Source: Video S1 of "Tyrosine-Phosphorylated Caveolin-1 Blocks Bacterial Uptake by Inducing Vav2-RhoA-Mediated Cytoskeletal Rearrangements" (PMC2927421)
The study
The authors infect cultured human epithelial cells with Neisseria gonorrhoeae carrying type IV pili (P+GC), and test what the host protein caveolin-1 (Cav1) and its signalling partners do early in infection.

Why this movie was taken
It is the live-cell part of the first description of where Cav1 is in infected cells. ME-180 cells (human cervical carcinoma line) were transfected with Cav1-GFP and imaged in serum-free medium at 37°C with a confocal system and a 63x phase-contrast objective; P+GC are used at 100 bacteria per cell. Left panel: a greyscale fluorescence view, apparently the Cav1-GFP signal alone. Right panel: Cav1-GFP in green over the phase-contrast image; bacteria have no separate colour stated for this movie. Neighbouring cells without green are visible only in phase contrast. The printed clock, apparently minutes:seconds, runs from 00:00 to 85:09 in the usable frames; the caption says 0 to 92 min. No scale is given.

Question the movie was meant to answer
Does the distribution of Cav1-GFP in host cells change during exposure to piliated gonococci, and if so, when and where?

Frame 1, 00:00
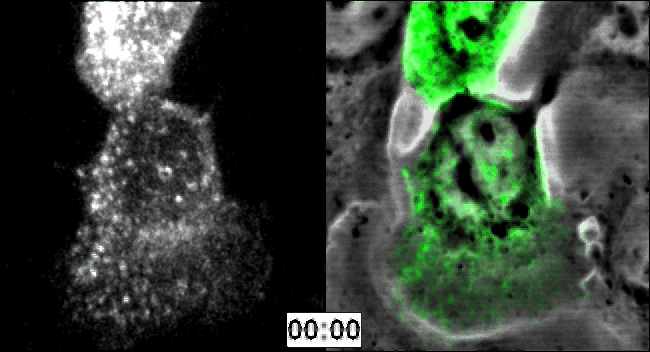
Cav1 in these ME-180 cervical epithelial cells is an integral membrane protein that inserts a hairpin into the inner leaflet of the plasma membrane. In other cells it oligomerises and, with cavins, shapes cholesterol-rich caveolae; it also moves through endosomes and the Golgi, and its phosphorylation can recruit signalling proteins. Piliated gonococci attach with type IV pili, gather into microcolonies and pull on the surface by retracting those pili, and in other work host proteins and actin collect beneath them. The experiment asks whether Cav1 joins that response.

At the start, Cav1 is spread through the cell as many separate puncta rather than gathered at one site. In the dimmer of the two expressing cells, they are scattered over the body and one flank and thin out into the broad, spread margin, as expected for caveolar clusters plus some internal vesicles. A few brighter spots, one ring-like, over the nuclear region are probably endosomes or vesicles above or below the nucleus. The neighbour expresses far more Cav1-GFP, so its surface and internal pools are harder to separate, and overexpression may fill non-caveolar compartments. Untransfected cells surround both. I cannot identify a bacterial microcolony on the expressing cells, nor any Cav1 patch suggesting one, so this serves as the baseline.

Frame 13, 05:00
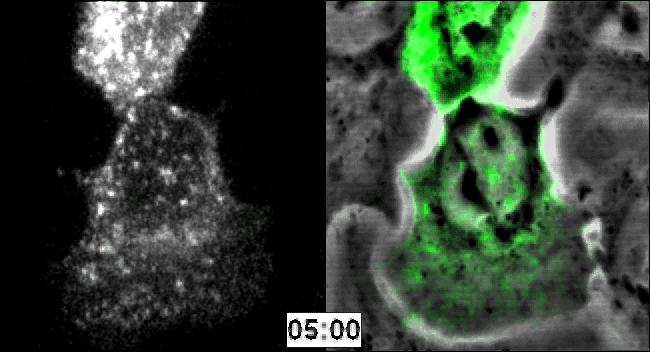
Cav1 in the dimmer cell stays dispersed over these five minutes, with no patch forming at any one surface site. Its puncta do rearrange: the clustered spots along one flank become sparser, and the ring-like spot over the nucleus loses its outline while other bright spots there persist. That fits mobile vesicles passing through the focal plane alongside slower surface clusters, though focus drift or bleaching could explain some of the thinning. The bright neighbour shows no new focus either.

The clearest activity is in an untransfected cell touching that flank. Its smooth, pale lobe gains darker contents, then loses its separate outline within about four minutes and merges with the cell body. This resembles a bleb that cytoplasm refills as a contractile actin cortex rebuilds, but local spreading of the cell is also possible. With no bacteria identifiable there, and blebbing common in uninfected cells, I would not attribute it to infection.

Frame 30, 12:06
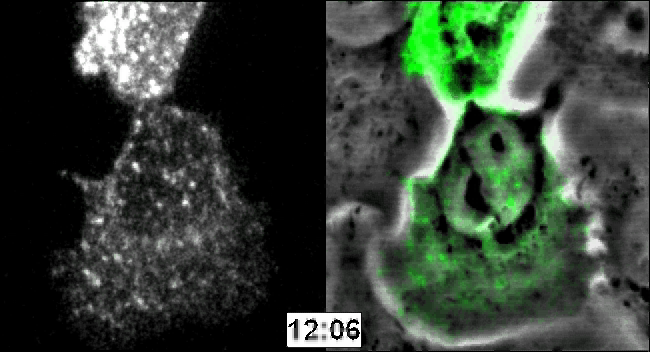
Cav1 still gathers at no single site. In the dimmer cell its puncta keep changing position over the nuclear region and broad margin, as expected for mobile vesicles, and the overall pattern holds even as the signal fades a little, perhaps from bleaching or focus drift.

What changes is cell shape. The flank of this cell beside the nucleus draws into a straighter, slightly concave edge, and a thin Cav1-bearing process beyond it becomes more distinct. This looks like membrane under tension between adhesions, with the process probably a retraction fibre left as actomyosin pulls the edge in. The bright neighbour's margin also becomes notched near their contact. A short line of Cav1 along the dimmer cell's opposite flank is more likely membrane seen edge-on or folded than new recruitment.

Small dark bodies lie near that flank, next to phase-bright material, but I cannot tell bacteria from host debris or granules, so these shape changes cannot be assigned to infection.

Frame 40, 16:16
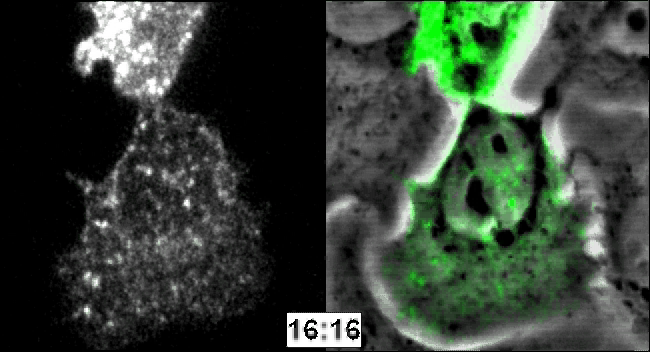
Cav1 remains dispersed at 16 minutes: the dimmer cell's puncta keep rearranging over the nucleus and margin, and none grows into a lasting patch. A very bright point at its outer margin is present only at 15:26, absent both 25 seconds before and 25 seconds after, so it is probably a detector event or a passing fluorescent particle rather than Cav1 recruitment. The short Cav1 line on that flank breaks into a loose loop of spots, which fits a membrane fold changing shape better than a stable assembly.

The cell borders are more active. The bright neighbour's notch deepens over the interval, leaving a Cav1-rich knob beside it. Probably actomyosin pulls the edge inward while the knob stays anchored, but overexpression stress could also contribute. Against the dimmer cell's flank, a textured lobe enlarges, mostly after 15 minutes, probably a bleb or ruffle from an adjoining cell. No microcolony can be identified at either site or elsewhere on this cell, so the remodelling is probably ordinary epithelial motility, and nothing here can be counted as a Cav1 response to bacteria.

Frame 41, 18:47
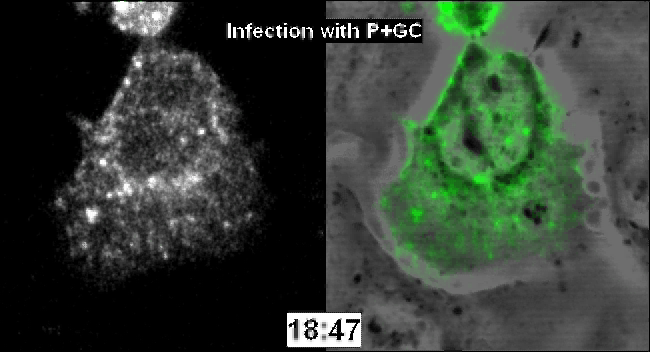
The experiment now enters its infection phase: the "Infection with P+GC" label suggests bacteria were added between 16:16 and 18:47. The first 16 minutes are therefore a pre-infection baseline, and the puncta movements, blebs and edge retractions seen then are probably the behaviour of uninfected cells.

A tight group of small dark bodies now lies over the dimmer cell's broad margin, just beyond the nucleus, where none was visible before. It is probably a gonococcal microcolony that landed already clumped, since type IV pili hold these bacteria together, though intracellular vacuoles remain possible. Bodies over neighbouring cells are harder to assign, because dark granules were already common there before infection.

Cav1 is not enriched at the cluster in this frame. It also looks different around the nucleus, with puncta lining its lower border and fewer over it. Because the field and focus shifted at this step, this probably reflects a different optical slice through perinuclear vesicles rather than a response to infection. The same shift means that this frame cannot say whether bacterial contact came before any Cav1 gathering.

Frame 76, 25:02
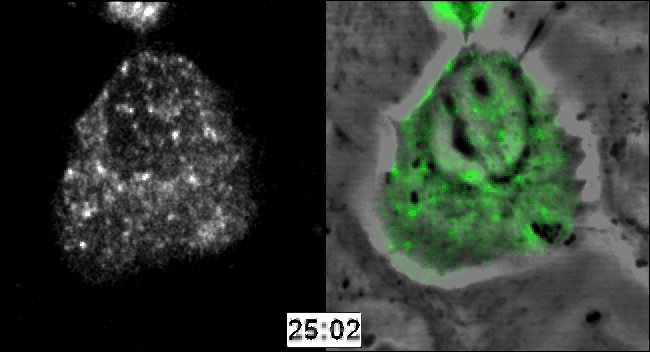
Cav1 now begins to gather at the bacteria. A diffuse Cav1 patch brightens beneath and around the small cluster from about 20:00 and is clear by 20:52, when it is about 1.75 times as bright as the margin around it and stronger than any comparable area of this broad margin. At that time the extra dark bodies that appeared near the cell edge at 20:02 are still separate, so the first handful of bacteria seems to be enough. By 22:32 the extra bodies have joined the cluster, which makes a gonococcal microcolony much more likely than the vacuoles I allowed for earlier, with retracting type IV pili probably pulling neighbours together. The enlarged group is compact by 23:22, and a newcomer lies beside it at 25:02.

The patch persists at this one site while the rest of the cell stays punctate, which separates it from the passing puncta. In other epithelial cells, pulling on pilus-coated beads gathers actin and ezrin within about two minutes (PMC3038865), so a pilus-driven response this fast is plausible. Lateral capture of membrane Cav1 or vesicle delivery could build the patch, though membrane folded around the bacteria would also brighten.

Paired bodies, probably diplococci, appear near the opposite flank, and its concave edge fills out after 22:32. Bacteria lie at that edge, but ordinary protrusion could explain it, and Cav1 spots there are not clearly recruitment.

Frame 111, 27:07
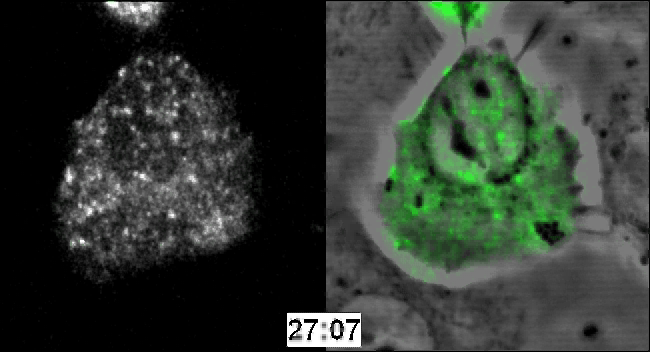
The host cell keeps Cav1 at the microcolony while the bacteria pack more tightly. The dark body still beside the cluster at 25:02 is no longer separate by 27:07, as expected if pilus retraction pulled it in, and the diffuse Cav1 patch stays alongside. Its persistence for more than four minutes favours local retention over passing vesicles, though folded membrane remains possible.

On the opposite flank, the authors' arrows at 25:27 mark Cav1 beside the probable diplococci, so I was perhaps too cautious there. By 27:07 Cav1 partly borders the inner pair, and a bright spot sits against the pair at the cell edge. This suggests that even one or two bacteria may engage Cav1, but spots were common here already and chance overlap is hard to exclude. A third pair, nearer the nucleus, disappears after 25:27; it probably detached, crawled away or left focus, and nothing here shows uptake. Elsewhere Cav1 stays punctate, so any response is local.

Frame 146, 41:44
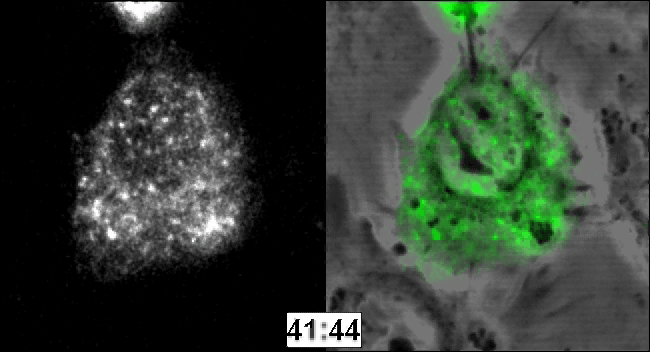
The host cell now concentrates Cav1 strongly at the microcolony. The diffuse patch gains a bright core by 32:08 that grows and persists to 41:44, against the colony's inner side, while puncta elsewhere keep changing position. Nearly 20 minutes of gathering at one site favours retention of Cav1 beneath the bacteria, perhaps by pilus-induced signalling or actin, over passing vesicles.

More bacteria settle on the broad margin from about 32 minutes, and others cluster over neighbouring cells. Cav1 also thickens near those on the opposite flank. A compact spot there lasts throughout and ends beside a dark body, but it was present before that contact was evident, so it is weaker evidence.

The cell contracts meanwhile: that flank draws inward, its spread edge recedes, and the link to the bright neighbour lengthens, probably through actomyosin. Thickening could brighten Cav1 generally but does not readily explain a focus at the colony. Bacteria may promote contraction, though similar retraction occurred before infection.

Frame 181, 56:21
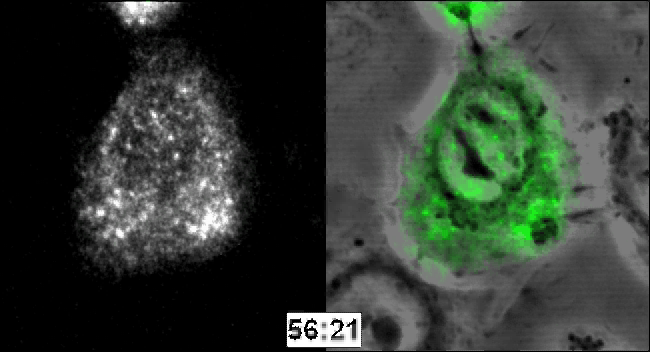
The host cell maintains and broadens its Cav1 accumulation at the microcolony. Cav1 persists along the colony's inner side through all 15 minutes and becomes a wider, many-spotted zone, while puncta over the nucleus keep rearranging. Spots coming and going within a lasting zone fit continual exchange or delivery, with local retention beneath the bacteria. The colony spreads briefly around 46:45, loses the separate bodies beside it and is rounder by 56:21, as expected if retracting pili pull members together.

A second site is probably forming. Dark bodies scattered over the margin line up below the nucleus at 44:14, then draw into a loose cluster clearest at 53:50–56:21. Cav1 lies brightly on its outer side, but that region was already rich in puncta and the bodies blur, so recruitment there is less certain, and perinuclear granules could contribute.

The cell body now changes shape little, so continuing contraction does not readily explain the persistent focus.

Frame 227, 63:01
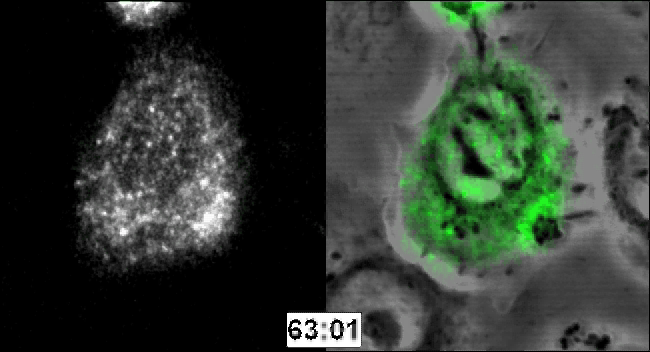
The host cell now holds Cav1 in a crescent around the microcolony's inner side. The separate bright patches there join into a nearly continuous band by 59:41, still present at 63:01, while puncta over the nucleus keep rearranging. The band faces the cell body, probably because membrane and vesicles bearing Cav1 are more plentiful there than in the thin outer margin. Retention near pilus contacts, with continued delivery, would explain it; membrane folded up around the bacteria could still add brightness. The colony gains a body at its outer edge by 59:41, so bacteria are probably still joining.

At the second site, distinct dark bodies resolve below the nucleus, making the perinuclear granules I allowed for less likely, though sharper focus may contribute. These bacteria have not packed tightly, and Cav1 forms only small spots among and beside them. The authors' arrows mark both sites at 62:36, but recruitment at this looser group remains weaker, perhaps because fewer pili pull together.

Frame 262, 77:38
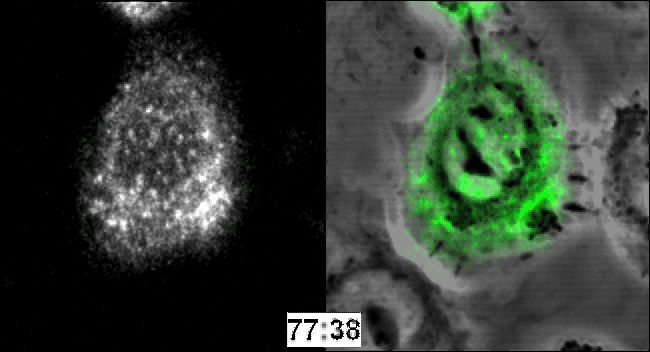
The host cell keeps its Cav1 band at the first microcolony throughout this interval, and the band sharpens into a nearly straight ridge along the colony's inner side by 65:31. It still lies there at 77:38, while puncta over the nucleus keep rearranging. A line this steady could be Cav1 held by a signalling or actin scaffold near the pilus contacts, or membrane folded up against the colony. The colony itself changes little, and nothing here shows uptake.

The second site matures. The separate bodies below the nucleus pack into a dense, granular group by 70:32, probably through pilus retraction, and a short Cav1 line borders its outer edge at 75:08–77:38. That strengthens the weaker case from 63:01, though Cav1 spots were already there and bacteria may mask some signal.

Beside the flank, more dark, thin processes span the gap to the neighbouring cell, probably retraction fibres or filopodia. A loose bacterial clump passes near the lower margin around 72:37 without staying.

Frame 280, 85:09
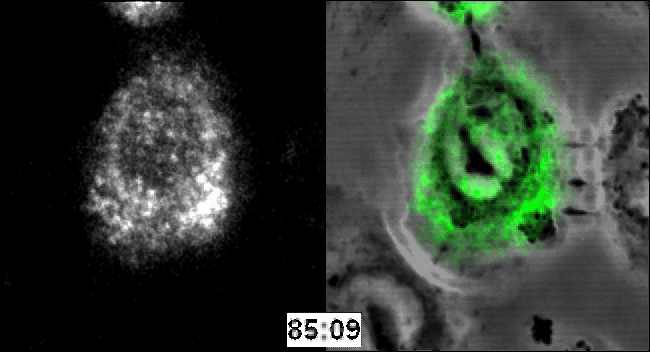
The host cell still holds Cav1 at the first microcolony, more than an hour after the patch first appeared. The straight ridge along the colony's inner side looks thicker and lumpier after about 80 minutes, but its brightness relative to the rest of the cell stays level, at nearly three times the cell median. The whole cell brightens as its spread area keeps shrinking, so the thickening probably reflects compaction more than fresh recruitment, and maintained retention is the safer reading. Cav1 also remains raised up the adjoining flank, as it already was at 77:38. Most of that stretch has no obvious bacteria, so a thicker or folded cell edge could explain it. The colony stays outside the densest Cav1, with no sign of uptake.

At the second site, the bacteria remain packed below the nucleus, but the short Cav1 line breaks into spots, so I read too much into it at 77:38: recruitment there is weaker or less stable. Small dark bodies that have sat at the nuclear border facing the first colony since about an hour stand out more as the pale nuclear area draws back from them. They may be bacteria or perinuclear granules, and they have no distinct Cav1 focus.

Overall, Cav1 redistributes after infection, most convincingly at the large, compact colony. With one cell followed closely, neither cause nor function is settled.

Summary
Cav1 sits in the inner leaflet of the host plasma membrane and in internal vesicles; gonococci bind outside through type IV pili, whose retraction packs them into microcolonies and pulls on the surface. Before infection (00:00–16:16), Cav1 in the dimmer cell is dispersed in mobile puncta, while cell borders bleb and retract. The infection label appears by 18:47, with a small probable microcolony on the broad margin. A diffuse Cav1 patch is clear around this small cluster by 20:52, before further bacteria join it by 22:32, and it persists at 27:07. The patch gains a bright core by 32:08, strengthens and widens until about 45 minutes, forms a crescent around 59:41–63:01 and a ridge at 65:31, and is still there at 85:09. Its strength relative to the rest of the cell levels off at nearly three times the cell median from about 42 minutes. Puncta elsewhere keep rearranging, so the cell probably retains Cav1 locally, fed by lateral capture or vesicle delivery. The cell's spread area shrinks by about a quarter, mainly before 40 minutes and again after 70. Its total Cav1 signal in the imaged slice changes much less, which fits redistribution. A second bacterial group below the nucleus packs by 70:32 with weaker, less stable Cav1.

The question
Yes, but the movie answers partly. Cav1 lacks a lasting focus before infection (00:00, 16:16), then gathers at the main microcolony within about two minutes of the first infection-labelled frame (18:47 to 20:52). Its brightest point there rises from about twice the cell median at 23 minutes to 2.8 times at 42 and 2.9 at 50–68, then holds; the extra brightness at 85:09 is shared by the compacting cell. Timing and place are therefore well supported at this site, less so at the second group and the paired bodies. One closely followed cell, unlabelled bacteria, a field and focus shift at infection, and no uninfected control of equal length prevent a firm causal claim. Thickened or folded membrane could also add signal, and neither the role of pili nor Cav1's function is tested.

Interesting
1. Cav1 first gathers beneath and around the bacteria (20:52–27:07), but its brightest part later lies along the colony's cell-body side (from about 60 minutes to 85:09). The cell may supply Cav1 from that side, or the thin outer margin may hold little membrane to recruit from as the edge retracts. I am confident of the shift, not its cause. Photobleaching recovery and three-dimensional imaging with a general membrane marker would separate supply, retention and folding.

2. The compact colony keeps Cav1 better than the group below the nucleus. Colony size, age or pulling force may set recruitment, but with two sites this is tentative, and perinuclear Cav1 confuses the second. Comparing many labelled colonies, including piliated mutants unable to retract, would test it.

3. The cell shrinks its spread area, leaving processes that bridge to a neighbour (56:21, 85:09). Actomyosin contraction, perhaps promoted by bacteria, could do this. I am confident of the shrinkage but unsure of infection's role, because edges retracted beforehand. Matched uninfected movies, myosin inhibition and traction-force measurements would help.

